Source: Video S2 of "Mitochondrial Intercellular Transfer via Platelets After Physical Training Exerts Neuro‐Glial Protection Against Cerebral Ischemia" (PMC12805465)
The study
The authors use mouse models of reduced brain blood flow and stroke, together with cultured rat brain cells, to study treadmill exercise, mitochondria from muscle, platelets and brain injury.

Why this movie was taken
It belongs to a set of time-lapse movies of cultured brain cells mixed with mitochondria extracted from skeletal muscle. The file has no descriptive caption; the paper lists movies of oligodendrocyte precursors, astrocytes and neurons. From the look of the culture and the likely file order this is probably the neuron movie (primary cortical neurons from embryonic day 17 Wistar rats), but this is not certain. Single panel, phase contrast overlaid with fluorescence. Red: the cultured cells' own mitochondria (TRITC-type MitoTracker). Green: the added muscle mitochondria (FITC-type MitoTracker). Whether the cells had been deprived of oxygen and glucose is not stated. 20x lens. The methods give one image every 30 min for 300 min, which does not fit the roughly 221 distinct frames, so the timing is unsure. No clock or scale bar is visible.

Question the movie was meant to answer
Where are the added green-labelled mitochondria relative to the red-labelled cells over time, and does that change?

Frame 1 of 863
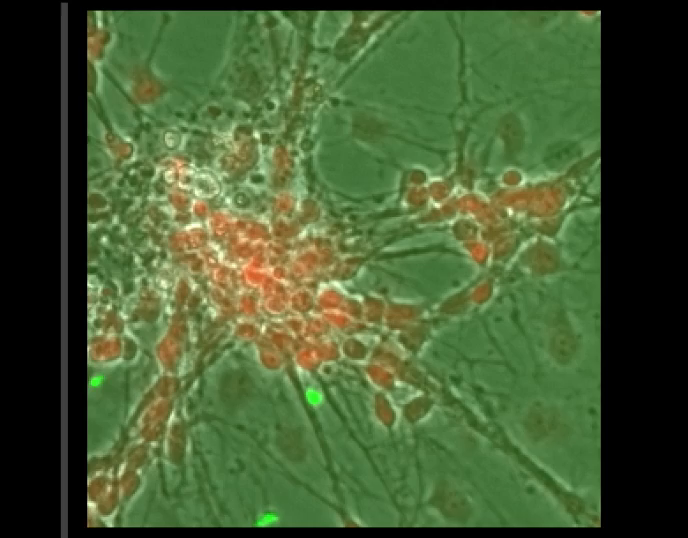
This looks like a network of cultured cortical neurons, because rounded cell bodies have gathered into clumps joined by thick bundles of neurites, with finer processes spread between them. The faint, broad, flat cells in the gaps are probably glia, which commonly persist in such cultures. Neurons depend on mitochondria to make the ATP that powers ion pumping and transport along their neurites, and to buffer calcium. The host MitoTracker marks the crowded cell bodies most strongly. Such dyes usually load according to membrane potential, so the label suggests polarised mitochondria at the time of staining, although stacked cells also add signal.

The main clump is not uniformly healthy. Along one flank lie vacuole-like, phase-bright bodies and granular, poorly labelled material, probably degenerating cells and debris; whether this reflects oxygen-glucose deprivation or ordinary culture loss cannot be told.

The experiment asks whether muscle mitochondria reach these cells. At the start, the donor label forms only three compact bodies, one beside the neurite bundles leaving the main clump and none clearly overlapping a host cell body. Each approaches the size of a soma, far larger than a single mitochondrion, so they are probably aggregates. They appear to be extracellular, and nothing yet shows uptake; even later overlap could mean surface attachment rather than entry.

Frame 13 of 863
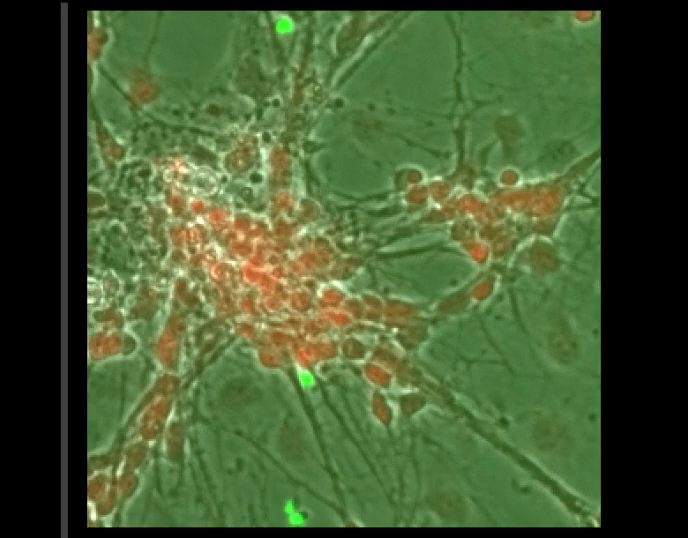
The donor mitochondria are still loose enough to be redistributed, while the neuronal network holds its place. The aggregate beside the neurite bundles now lies about one soma width closer to the main clump and abuts a strongly labelled cell body at its edge. This is the first apparent contact, but the donor label stays compact and distinct, so contact is not yet uptake. The lower aggregate has shifted and become two-lobed, another has appeared near the upper bundles, and the one at the flank has gone. With such large jumps, some may be different aggregates.

Isolated mitochondria lack a cytoskeleton to travel along outside cells, so medium drift and settling probably move them; a motile phagocyte carrying them is also possible.

In the damaged flank, phase-bright bodies have vanished in one place and appeared in another, which suggests that debris is shifting or cells are still degenerating. Most neighbouring somata hold their position, so no general collapse accompanies this. Their host label is nevertheless already dimming: it falls by about 5% over the main clump and less over the second clump. Bleaching, dye loss or a falling membrane potential could each do this.

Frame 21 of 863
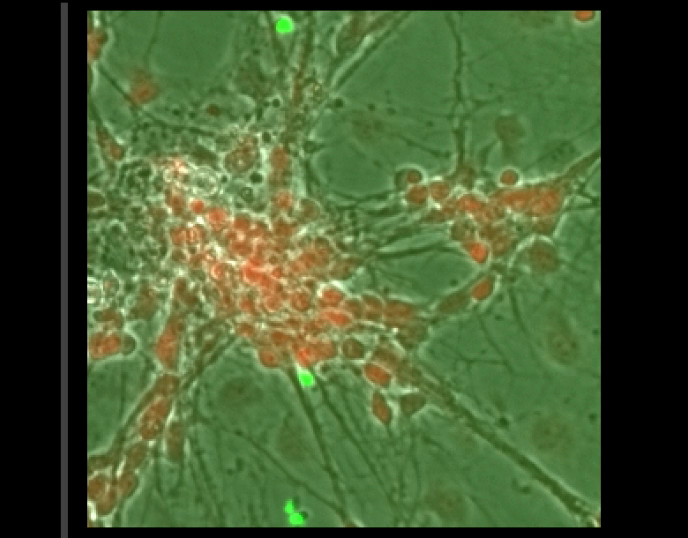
No biological time passes here, because these frames repeat the exposure that began at frame 13. The stillness of the neurons, the debris and the donor mitochondria therefore says nothing about settling, adhesion or survival.

The exposure does show how matters stand. The donor aggregate at the edge of the main clump abuts the strongly labelled soma at the root of the neurite bundle, with a compact outline and no donor label spreading into the soma or along the adjoining neurites. The upper aggregate lies beside the upper bundles and the two-lobed one over open ground, neither against a labelled soma. One exposure cannot separate a stuck aggregate from one that is passing, so persistent contact and uptake are both untested.

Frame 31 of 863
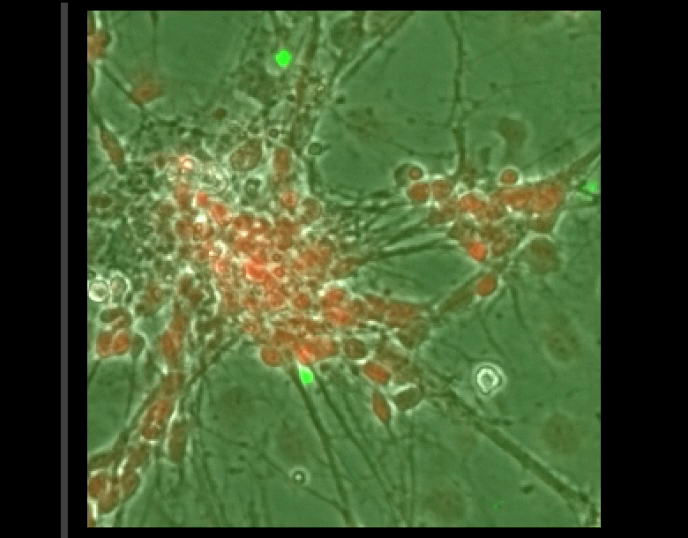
The donor aggregates now behave differently: one holds at the edge of the main neuronal clump while the others still move. The held aggregate keeps its contact with the strongly labelled soma and the root of the neurite bundle through a step that displaced the rest, which makes real adhesion more likely. It remains compact, with no donor label visible inside the soma, so uptake is still unshown.

The upper aggregate has moved one to two soma widths toward the clump, the two-lobed one has gone, and fainter donor label has appeared by neurites beyond the second clump. All of this comes in one step between exposures, so the path taken in between is unseen and passing aggregates could replace one another.

Phase-bright round bodies without clear donor or host label have arrived over open ground, probably detached dying cells or debris carried by the medium. Most neurons keep their positions, although somata beside the damaged flank have shifted slightly, and host label over the main clump fades by a few per cent more.

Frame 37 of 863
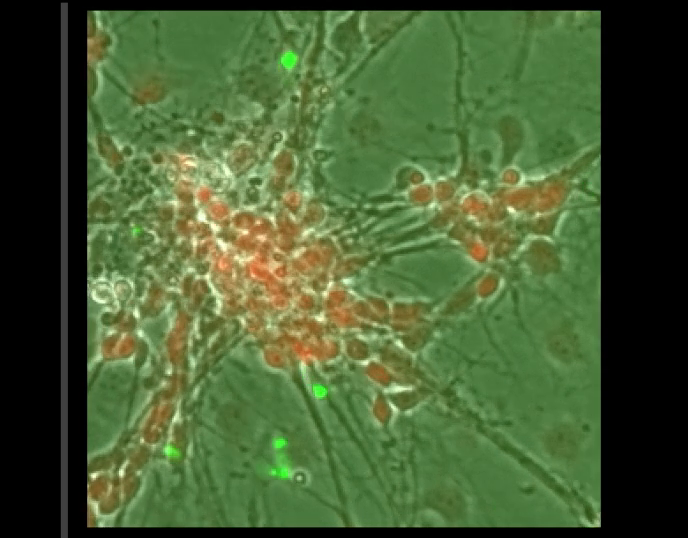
Donor mitochondria are still arriving and leaving rather than being taken up steadily. The aggregate at the main clump's edge has come away from the strongly labelled soma by about a soma width and now lies between the neurite bundles, so my earlier inference of real adhesion looks wrong: the contact was loose or coincidental.

Other donor bodies have appeared: one against the lower end of a soma in the column of cells along a neurite bundle, a faint one in the damaged flank, and a pair over open ground with a diffuse haze between them. The haze suggests loosely clumped material, partly out of focus or moving during exposure. The label beyond the second clump has gone. Scattered appearances and losses fit aggregates drifting or settling through the focal plane better than directed transport by cells.

The aggregate against the soma could be on, above or beside it. Most host somata keep their arrangement while their label continues to dim slowly, more in the main clump than in the second. A large phase-bright body has left the open ground, as expected of loose debris.

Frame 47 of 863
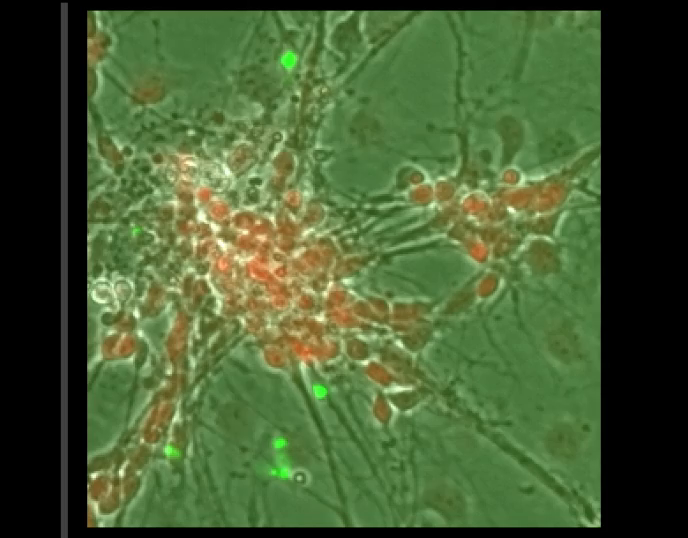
No biological time passes here either: these frames repeat the exposure that began at frame 37. The unmoved neurons, debris and donor mitochondria therefore give no evidence that anything has stuck or stabilised.

In this exposure the aggregate that left the strongly labelled soma lies between the neurite bundles, another touches the lower end of a soma in the cell column, and a faint one lies in the damaged flank. None spreads donor label into a host cell body or along a neurite, so uptake is still unshown. The haze between the pair over open ground could be loosely clumped donor material out of focus or blurred by movement during the exposure; only a later exposure can tell these apart.

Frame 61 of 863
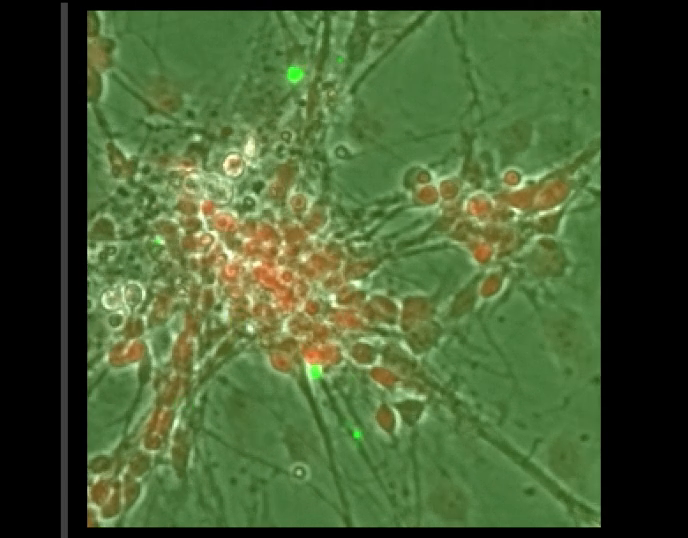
A neuron, or another cell, at the damaged flank appears to be dying. Where an oval, host-labelled soma lay beside the granular material, there is now a round, phase-bright body that keeps some host label and later looks smaller, with a bright fragment beside it. Rounding and shrinkage suit loss of adhesion and cell death, though a floating cell settling there could look similar.

A donor aggregate again abuts the strongly labelled soma at the main clump's edge and holds through two steps. Dismissing that contact as loose or coincidental was premature: a flexible tether or sticky site could recapture it, unless this is a different aggregate. It stays compact, so uptake remains unshown.

Elsewhere contacts are brief. Diffuse donor label overlapped the clump's lower edge and then disappeared, as did the label along the cell column. Passing, out-of-focus aggregates explain this better than uptake followed by dispersal. The pair over open ground has also gone, so it had not stuck, and a small donor body now lies along a neurite farther out. Most neurons retain their arrangement, but host label over the main clump has fallen to about four-fifths of its starting level.

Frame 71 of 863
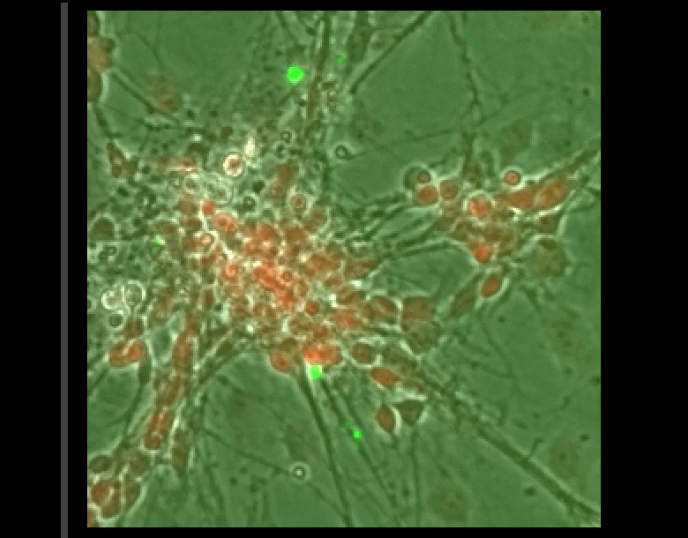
No biological time passes in these frames, which repeat the exposure that began at frame 61. Neither stable adhesion of the donor mitochondria nor a halt in cell death can be read from the stillness.

The exposure shows the aggregate at the main clump's edge abutting the strongly labelled soma at the root of the neurite bundle, sharply outlined and with no donor label extending into the cell. A smaller donor body, with a fainter speck beside it, lies along a neurite farther out from the clump. Mitochondria inside neurites are known to travel along microtubules or to sit docked, but a particle resting outside the neurite would look the same here, so its alignment with the neurite is suggestive at most. The rounded cell in the damaged flank keeps its host label, which shows that dye is retained rather than that the cell is healthy.

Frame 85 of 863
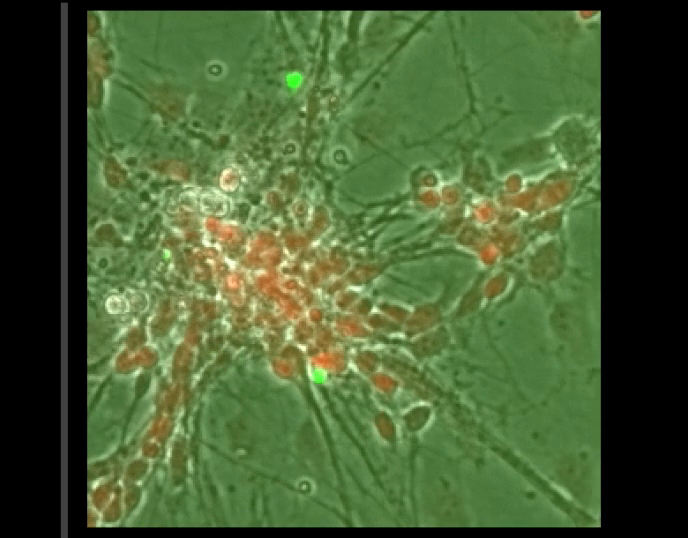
The donor mitochondria sort into a few bodies that stay near the cells and others that pass through. A soma-sized aggregate appeared at the clump's lower edge, over a neurite bundle, and was gone by the end without leaving visible donor label in the neurites or somata, so it probably drifted through. The small body along the outer neurite also vanished, which weakens the idea of a docked internal mitochondrion. The aggregate at the strongly labelled soma, however, kept contact through both steps, strengthening the case for adhesion. It remains compact, so uptake is still unshown.

The faint flank aggregate shifted with neighbouring somata, suggesting it is trapped in that material. The clump's damaged edge moved inward slightly more than the rest of the field, perhaps as neurite tension compacts it. Host label over the main clump is now about a quarter below its starting level, with a smaller fall in the second clump, so the loss is general but uneven.

A poorly labelled, triangular cell below the clump became oval, consistent with retraction or early stress. Beyond the second clump, a flat, unlabelled cell, probably glial, pulled its margins in and thickened, leaving a ruffled edge. It may be migrating, detaching or rounding up to divide.

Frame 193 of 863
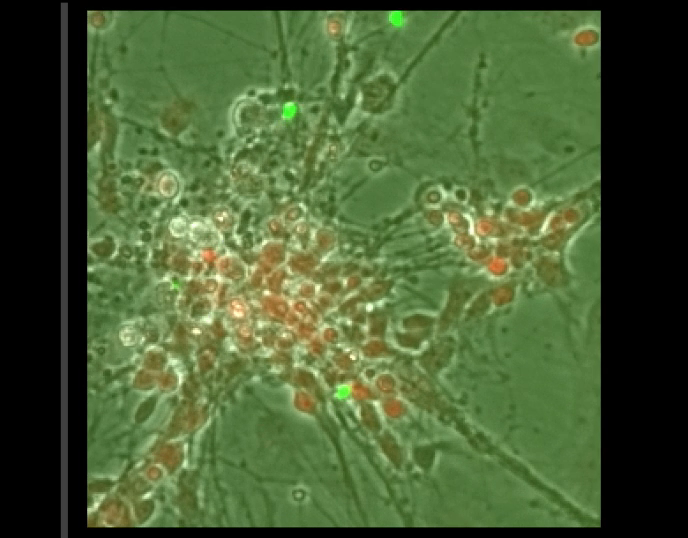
Cells here divide and deteriorate side by side. Beyond the second clump, the flat unlabelled cell becomes a sphere by frame 97, two lobes joined at a narrow waist by frame 109, and then two flattening cells. This is most probably mitosis of a glial cell, so the culture can still support division. Cultured cells often need about an hour for mitosis (median 52 min in HeLa, PMC3180452), which suggests that successive exposures are roughly half an hour apart.

The neurons fare worse. In the second clump, elongated somata separate into small round bodies, mostly in the later part of the interval, and a thin neurite above them becomes beaded, a common sign of axonal degeneration. A flat, labelled cell at the damaged flank rounds into a phase-bright body. Host label continues its steady decline, to a little under 60% of its start in the main clump and about 73% in the second. Dye leakage, bleaching or lost membrane potential could contribute; label in the cell-free gaps rises slightly at first, which hints at leakage.

The donor aggregate stays against the strongly labelled soma as that cell appears to shrink and dim, which supports adhesion to the cell or adjoining neurites. It stays compact, so uptake is still unshown, and other donor bodies only pass by. Much of the movement matches a shift of the whole field. A large, vacuolated cell now abuts the upper aggregate; it could be a phagocyte or a dying cell.

The oval cell below the clump became angular again and kept changing shape, so my earlier suggestion of early stress looks wrong.

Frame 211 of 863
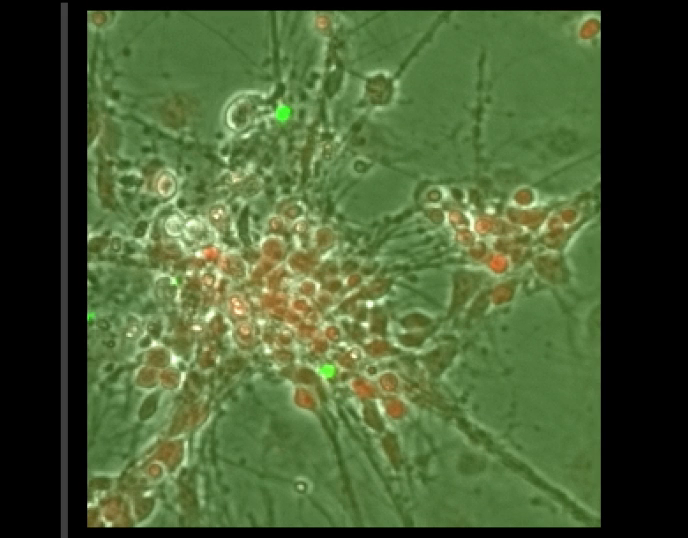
The donor mitochondria are held near the main clump, but not firmly on one neuron. In a single step, the aggregate leaves the strongly labelled soma by roughly one to two soma widths and reaches the clump's lower edge at the root of a neurite bundle, while that soma barely moves. The previous note's support for adhesion to that soma therefore looks too strong; loose trapping or a flexible tether among the neurites fits better. The aggregate stays compact, so this is not evidence of uptake.

The upper aggregate shifts with the vacuolated cell and remains beside it, consistent with attachment, but the cell does not visibly engulf it. The donor body farther along the upper neurites has gone, and a small one has appeared beyond the damaged flank.

In that flank, a vacuolated body gives way to small bright fragments, probably a dying cell collapsing or detaching. The angular cell below the clump loses its dark, compact body and leaves only a small dark remnant with a thin process toward the neurite bundle, as if it had thinned, moved off or collapsed. Most somata keep nearly all their host label through this step, so there is no matching sudden loss across the network.

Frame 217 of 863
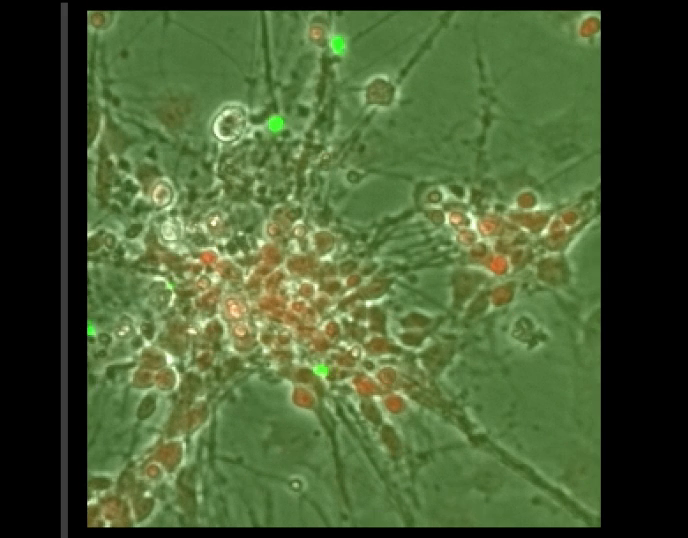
The network is contracting unevenly around the main clump: neurites and cells on its upper side move toward it by up to about a soma width, somata along its lower edge rise slightly, and the second clump hardly moves. Neurite tension pulling on weakening attachments probably drives this, since a stage shift would move everything alike.

The upper donor aggregate moves by the same amount as the nearby neurite mesh, while the vacuolated cell rounds up and draws farther from it. The earlier idea that it was attached to that cell therefore looks less likely; it is probably caught on the neurites. The faint flank aggregate also moves with its neighbours, and the lower one stays at the bundle root. A new soma-sized aggregate appears beside the upper bundle. All stay compact, so uptake is still unshown.

In the flank, one of two vacuolated bodies and an elongated cell have gone, through detachment, collapse or movement out of focus, and an irregular clump, probably debris, has landed on open ground.

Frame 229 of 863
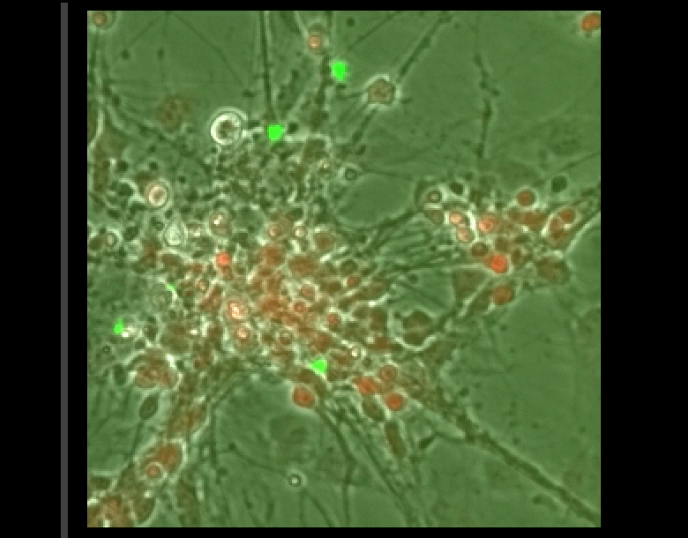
The neurites on the upper side of the main clump keep pulling inward, again in one step after a still stretch that is probably repeated exposures. The upper donor aggregate and a labelled cell beside the upper bundle move toward the clump by about half a soma width, while the angular cell beyond that bundle and most of the second clump barely shift. This supports contraction of the mesh and an aggregate caught in it.

The donor body beside the upper bundle travels over twice as far as that neighbouring cell, so traction alone does not explain it; it probably slid or drifted along the bundle. Another, apparently the one first seen at the field edge, reaches bright fragments in the damaged flank, possibly sticking to debris. The lower aggregate remains at the bundle root. All stay compact, so uptake is still unshown.

A strongly labelled soma near the flank rounds and moves inward, keeping its host label, which suggests weakened attachment. The debris on open ground has gone, so it had not stuck firmly.

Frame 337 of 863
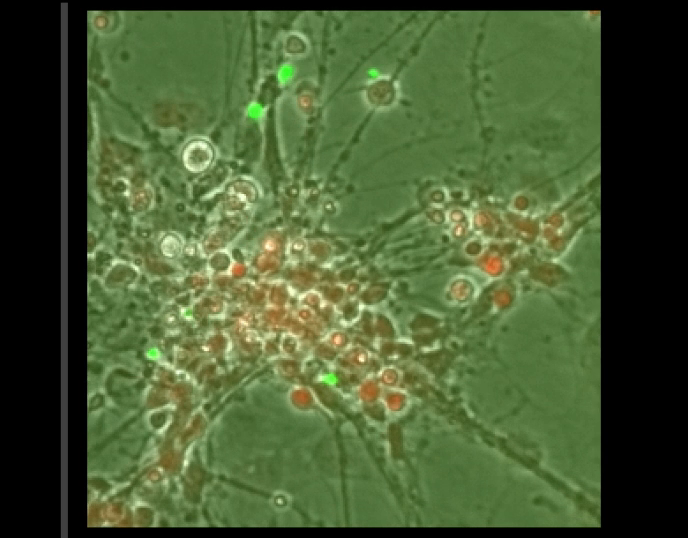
The network keeps contracting, but the two upper donor aggregates no longer follow it. Flank somata and both flank aggregates move inward together, and neurites below the flank tighten into a cleaner arch, as expected when tension overcomes weak attachments. The upper aggregate instead moves outward as the mesh beneath it thins, so the idea that it was caught in that contracting mesh now looks wrong. The other crosses between bundles over several steps, then turns outward. Both end beside a dark, elongated, unlabelled cell, perhaps a motile glial cell carrying them, though shifting neurites or drift could do the same.

Within the thinning mesh, a large granular cell with a bright, curved margin emerges and lengthens toward the clump, possibly a phagocyte clearing debris or a dying cell swelling. A flat, labelled cell beside the second clump rounds up quickly, keeps its host label and shows no division.

A small donor body now touches the angular cell, which has rounded. The lower aggregate stays at the bundle root. Uptake is still unshown.

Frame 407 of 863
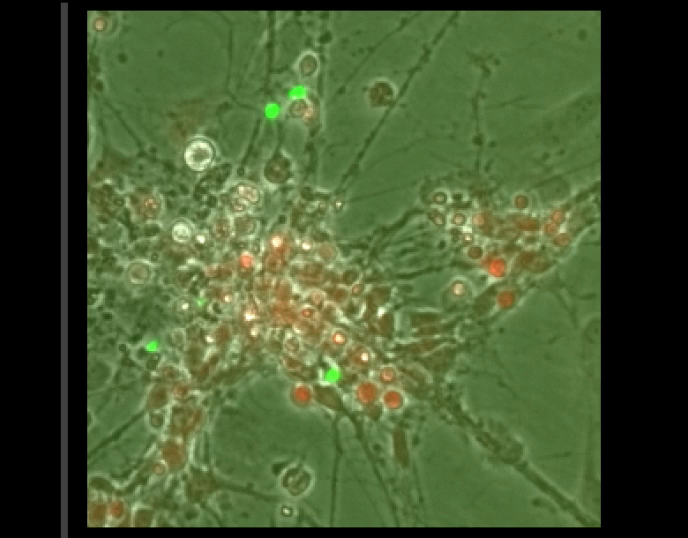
The donor mitochondria stay outside the network's cells while several of those cells round up or break down. The dark cell beside the two upper aggregates resolves into two: a small round one that keeps touching one aggregate as both move against a labelled neighbour, and an elongated one that draws in its process and becomes a teardrop. My single carrier cell was therefore probably wrong. The other aggregate shifts sideways with its neurite by a similar amount, so it is probably stuck to that neurite.

The granular cell in the mesh loses its bright margin and separates into rounded bodies, which favours death over phagocytosis. Beside the second clump, the labelled cell that rounded has shrunk without dividing, and a beaded neurite nearby has lost its outer length early on, through retraction or breakage.

The donor body on the angular cell left quickly, so that contact was transient. A blebbed body landed below the arch. The aggregate at the bundle root stays compact, and uptake remains unshown.

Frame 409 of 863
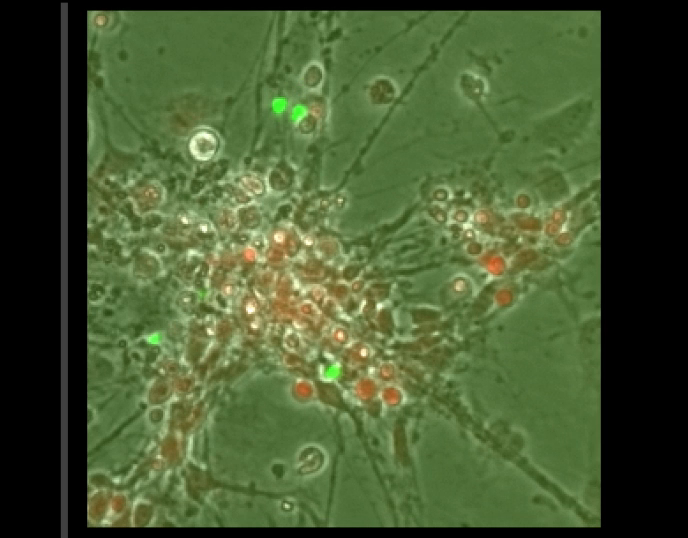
In one step, the donor aggregate beside the small round cell moves with it toward the main clump and goes from its outer side to its flank. Continued contact despite the rolling supports a loose tether at the cell surface; the label keeps a sharp boundary, so uptake is still unshown. The other upper aggregate moves sideways and slightly outward while the dark cell below moves inward. It still lies over thin processes, so it may be stuck to a neurite that is itself shifting.

The network is also being pulled unevenly: upper cells move inward as damaged-flank cells move outward toward them, and the second clump barely moves. Beyond the second clump, a beaded neurite becomes sharply kinked beside a newly visible rounded body, suggesting a lost attachment or traction from that body. One bright flank body disappears and another loses its bright rim, through collapse, detachment or defocus. The blebbed body below the arch turns and drifts inward, so it had not stuck.

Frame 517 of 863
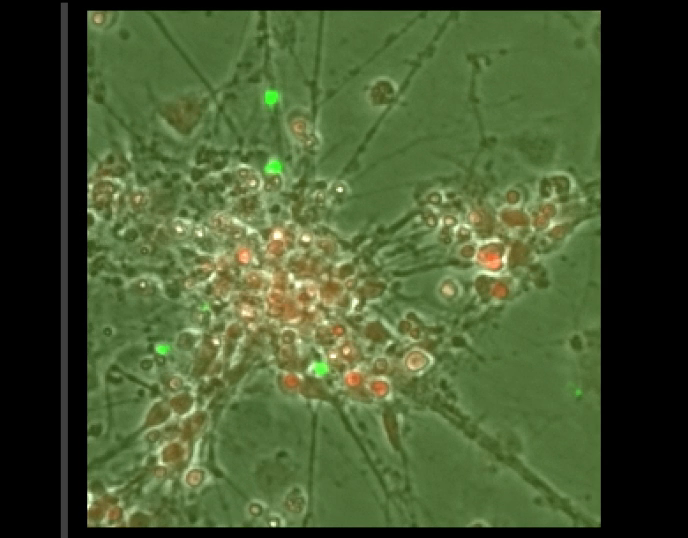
Cell loss is now widening across the network, and donor aggregates lying close by leave no visible label in host cells. Below the damaged flank, an angular neuron-like cell loses its long process as dark fragments appear, then becomes a small, round, host-labelled body. Somata at the main clump's lower edge also round up, one acquiring a bright rim, which suggests failing adhesion or cell death. Remaining host label shows that the dye is retained, not that these cells are healthy.

Beyond the second clump, a rounded body turns granular and vanishes, leaving a neurite behind. The bright vacuolated body at the upper edge persists for most of the interval, then shrinks to a fragment and disappears, probably through lysis or detachment.

One upper donor aggregate keeps touching the small round cell, then separates late and reaches the main clump's upper margin while that cell stays behind. Its earlier tether was therefore temporary at most. The bundle-root aggregate shifts with neighbouring somata, consistent with local trapping. Both stay compact, so uptake remains unshown.

